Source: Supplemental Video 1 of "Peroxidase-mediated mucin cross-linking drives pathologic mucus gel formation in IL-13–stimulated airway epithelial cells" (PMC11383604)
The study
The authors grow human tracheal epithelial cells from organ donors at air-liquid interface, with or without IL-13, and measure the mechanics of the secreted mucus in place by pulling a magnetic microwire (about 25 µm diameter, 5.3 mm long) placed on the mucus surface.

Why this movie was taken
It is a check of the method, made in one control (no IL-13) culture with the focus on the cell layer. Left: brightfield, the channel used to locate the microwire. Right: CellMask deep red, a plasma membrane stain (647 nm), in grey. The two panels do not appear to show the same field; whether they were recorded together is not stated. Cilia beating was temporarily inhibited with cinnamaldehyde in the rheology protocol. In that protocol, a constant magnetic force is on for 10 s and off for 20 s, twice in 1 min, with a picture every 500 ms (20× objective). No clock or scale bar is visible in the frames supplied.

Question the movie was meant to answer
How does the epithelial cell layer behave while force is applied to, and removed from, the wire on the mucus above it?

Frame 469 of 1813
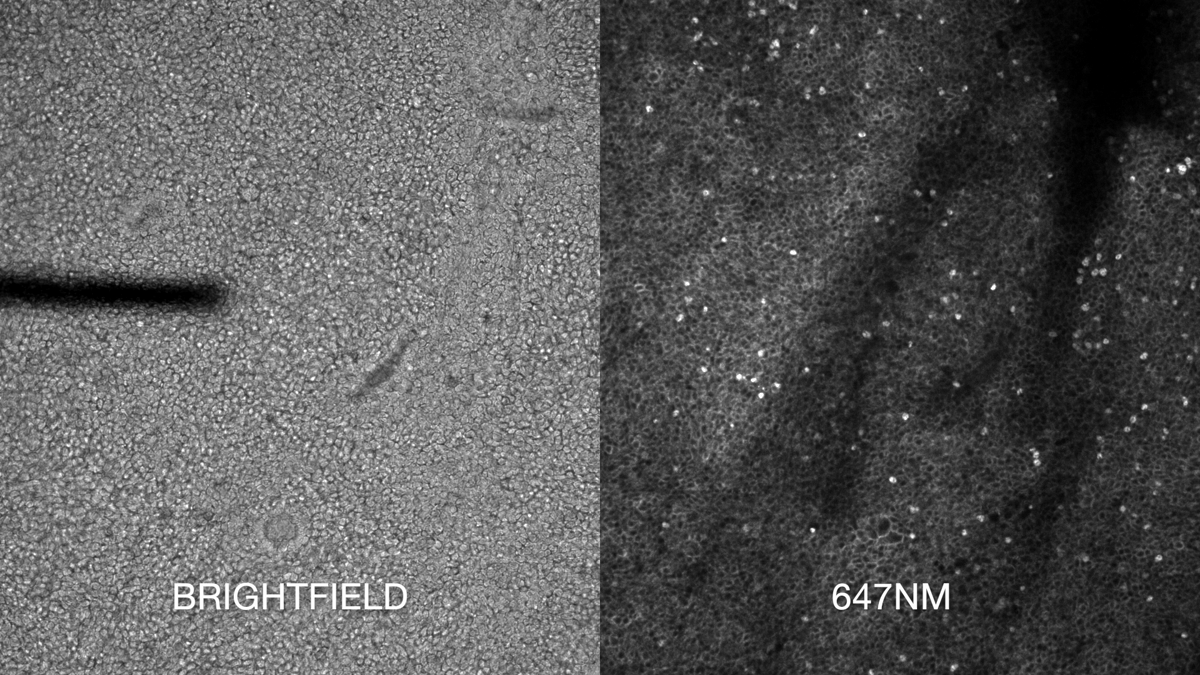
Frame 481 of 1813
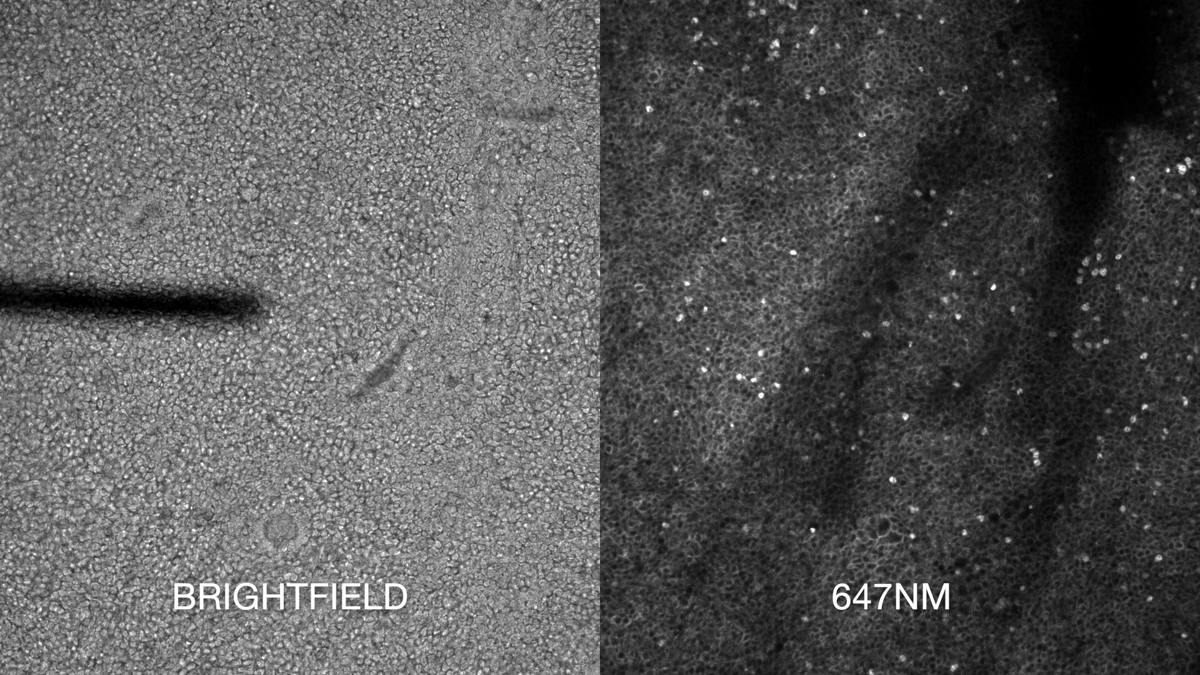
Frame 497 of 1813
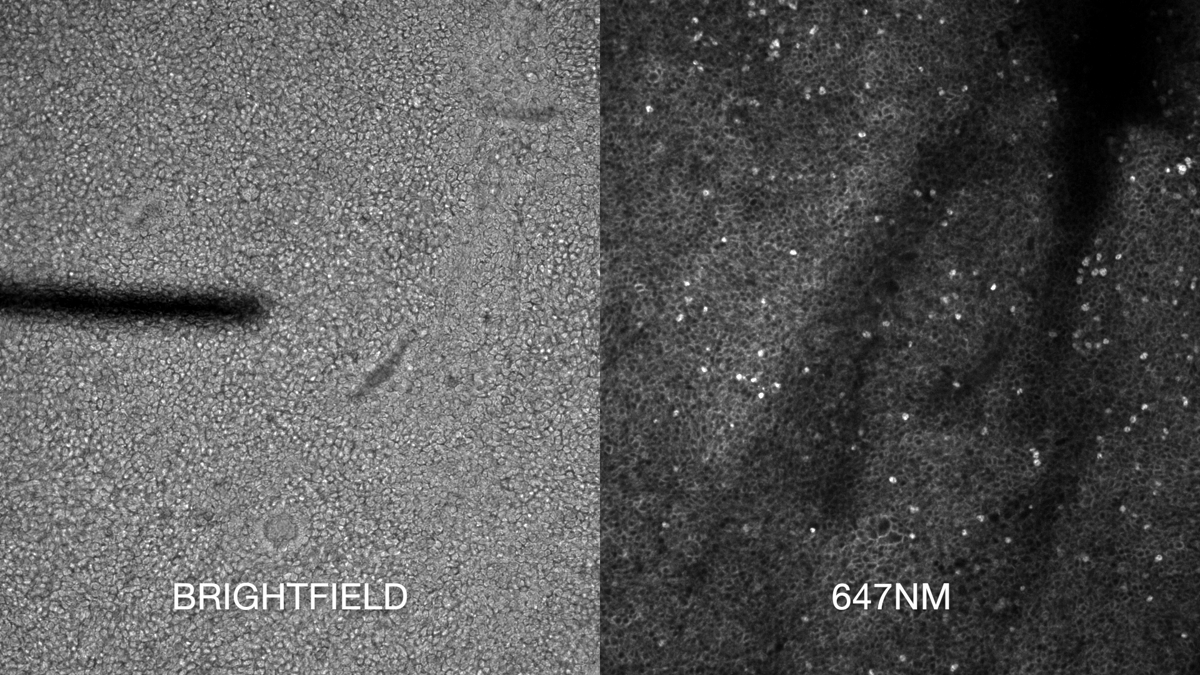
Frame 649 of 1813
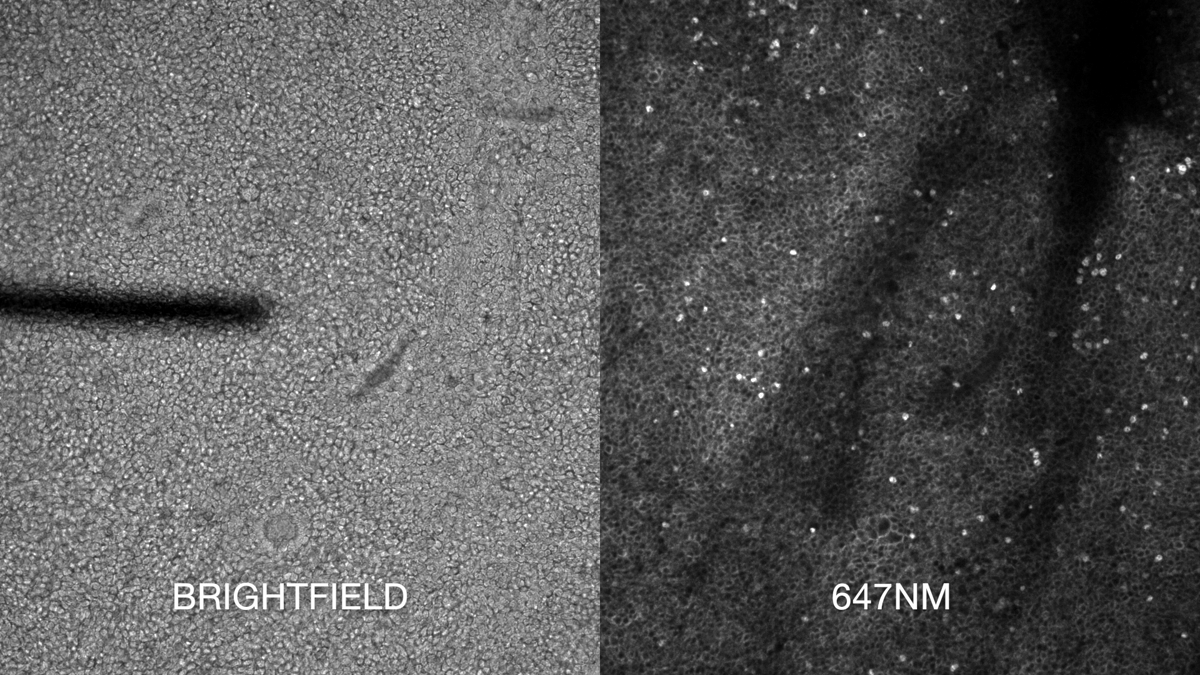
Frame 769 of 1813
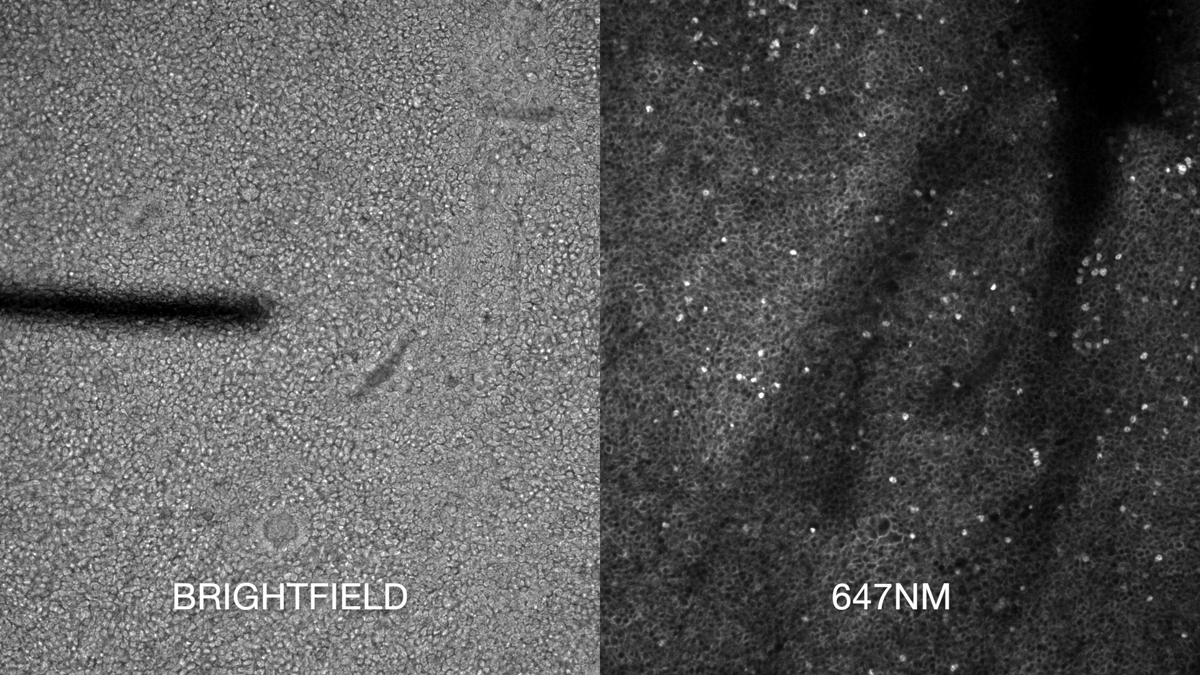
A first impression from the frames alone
Near-complete recovery needs an anchor, yet the cell layer shows no strain. Seen: after about 36 µm of displacement held for about 10 s, the wire returns to within about 1 µm, while CellMask-stained membranes beneath it stay put to about 0.1 µm. Established: elastic return needs a fixed reference, so a gel sliding freely on a liquid layer should not come back. Inference: the gel is probably held by the cell surface, by passive cilia acting as bristles, by mucin strands from secretory cells, or sideways by the wider mucus sheet. Surface tension at the wire is an alternative spring. Which element holds the mucus is not explained by the background, and it matters for how readily mucus is cleared.

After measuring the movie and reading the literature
Mucus springs back while the cells stay still
A wire pulled about 38 micrometres across airway mucus came 97% of the way back while the cells beneath did not visibly move, but stiff cells under very soft mucus should look still, so the movie does not show what holds the mucus.

What could not be tested comes first. No movie here shows which element holds the mucus: none has a vertical section, a culture without cilia or mucus, or altered surface tension. Nor could I prove that the two channels were recorded at the same time.

What is seen. In one control culture a magnet pulled the wire about 38 µm, twice. Twenty seconds after the first release it lay 1.1 µm from its start, 97% recovered and still creeping home; the second pull matched the first for the 4 s of recovery recorded. At 4 of 4 force switches the membranes moved no more than at sham times, about 0.02 px or 20 nm at most, in a test that reads an injected 0.1 px correctly. The two panels register at zero offset, so these are the cells beneath the wire.

What it means. Elastic return needs a fixed reference; that is mechanics. The contrast with unstrained cells is the weak part. From the paper's calibration I infer a stress near 0.2 Pa at the control current. On cells near 1 kPa (recalled) that gives nanometres. A still epithelium is expected whatever the anchor.

A further test, in 1 other control movie. Three of 3 debris objects follow the wire, by 26%, 15% and 9% of its travel at about 83, 111 and 142 µm, and all 3 have moved back by 4 s after both releases. This disfavours a sheet sliding freely and a spring only at the wire. But it is 2-4 times the motion expected for a held layer 57 µm deep; a fit needs about 100 µm, against 57 ± 16 µm reported. Partial slip, or imperfect geometry, may explain that, and I lowered my confidence to 70%.

Repeatability. Near-complete recovery appears in 1 of 2 other movies: IL-13 yes, control about 68%. It is within the plotted range: control donor 5 of 5 in Fig 3A recovers almost fully.

Already known. The authors report that cells did not deform, citing this video, and assume no slip. Anchored, recoiling mucus in CF pigs and goblet-cell anchoring in pig trachea are published.

Loose end. The debris lags the wire during both pulls in 3 of 3 objects, which a uniform linear layer should not do. I first also read recovery as falling with distance; drift correction removes that. Tip passage and large travel remain as ordinary causes. I give real layering or slip about one chance in eight. Beads imaged in vertical section during a pull would decide.

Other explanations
1. Partial slip or sideways hold by the wider mucus sheet as the main anchor (15%). For: 3 of 3 debris move more than a 57 µm no-slip layer predicts. Against: steep decay over 83-142 µm.
2. Capillary spring at the wire alone (8%). For: raw 20 s recovery is 68% for the wire, 36%, 31% and -8% for debris. Against: 3 of 3 debris move back within 4 s in both pulls; with pre-pull drift removed the debris recover 54%, 56%, 52%; wire recoil differs strongly between movies. A partial share is not excluded and no mucus-free control exists.
3. Magnet or coil artefact (<5%). Against: the same method leaves 32% unrecovered in the other control.
4. Wrong field, drift or insensitive tracking (<3%). Against: checks.
5. Cells moved but channels were not simultaneous (<5%). Not excluded by measurement.

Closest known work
Nearest opened: PMC11383604 itself. Same: still cells, assumed no-slip, elastic recoil plotted. Different: does not test what holds the mucus.
PMC9060506 (opened, passages): CF pig mucus strands recoil because one end is held at gland ducts. Same principle; differs in CF airways, glands, cilia as the pulling force.
PMC5596833 (opened, passages): suggests goblet-cell MUC5AC anchors MUC5B bundles at many surface sites. Same candidate anchor; differs in pig trachea and no applied force.
PMC4975472 (abstract in search only): modelled mucus flow and wall effects in culture.
Left as new: only the zero-offset registration, a tighter bound on cell movement, and the debris decay, in 1 movie each. None identifies the anchor.

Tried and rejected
- Recovery falling with distance in the control movie: withdrawn. Raw 36%, 31%, -8%; drift-corrected 54%, 56%, 52%. My earlier hand estimate of 25% for the farthest debris was wrong.
- Drift-corrected wire recovery (90%) not used: the tip tracker jumps at the drawn dashed line before the pull, so its drift is unreliable.
- Mucus displacement in the main movie: features move, but polarity is ambiguous and a blank patch also responds.
- Wire shading in 647 nm as a simultaneity test: not above sham.
- First tip tracker failed in movies 2 and 3; replaced.

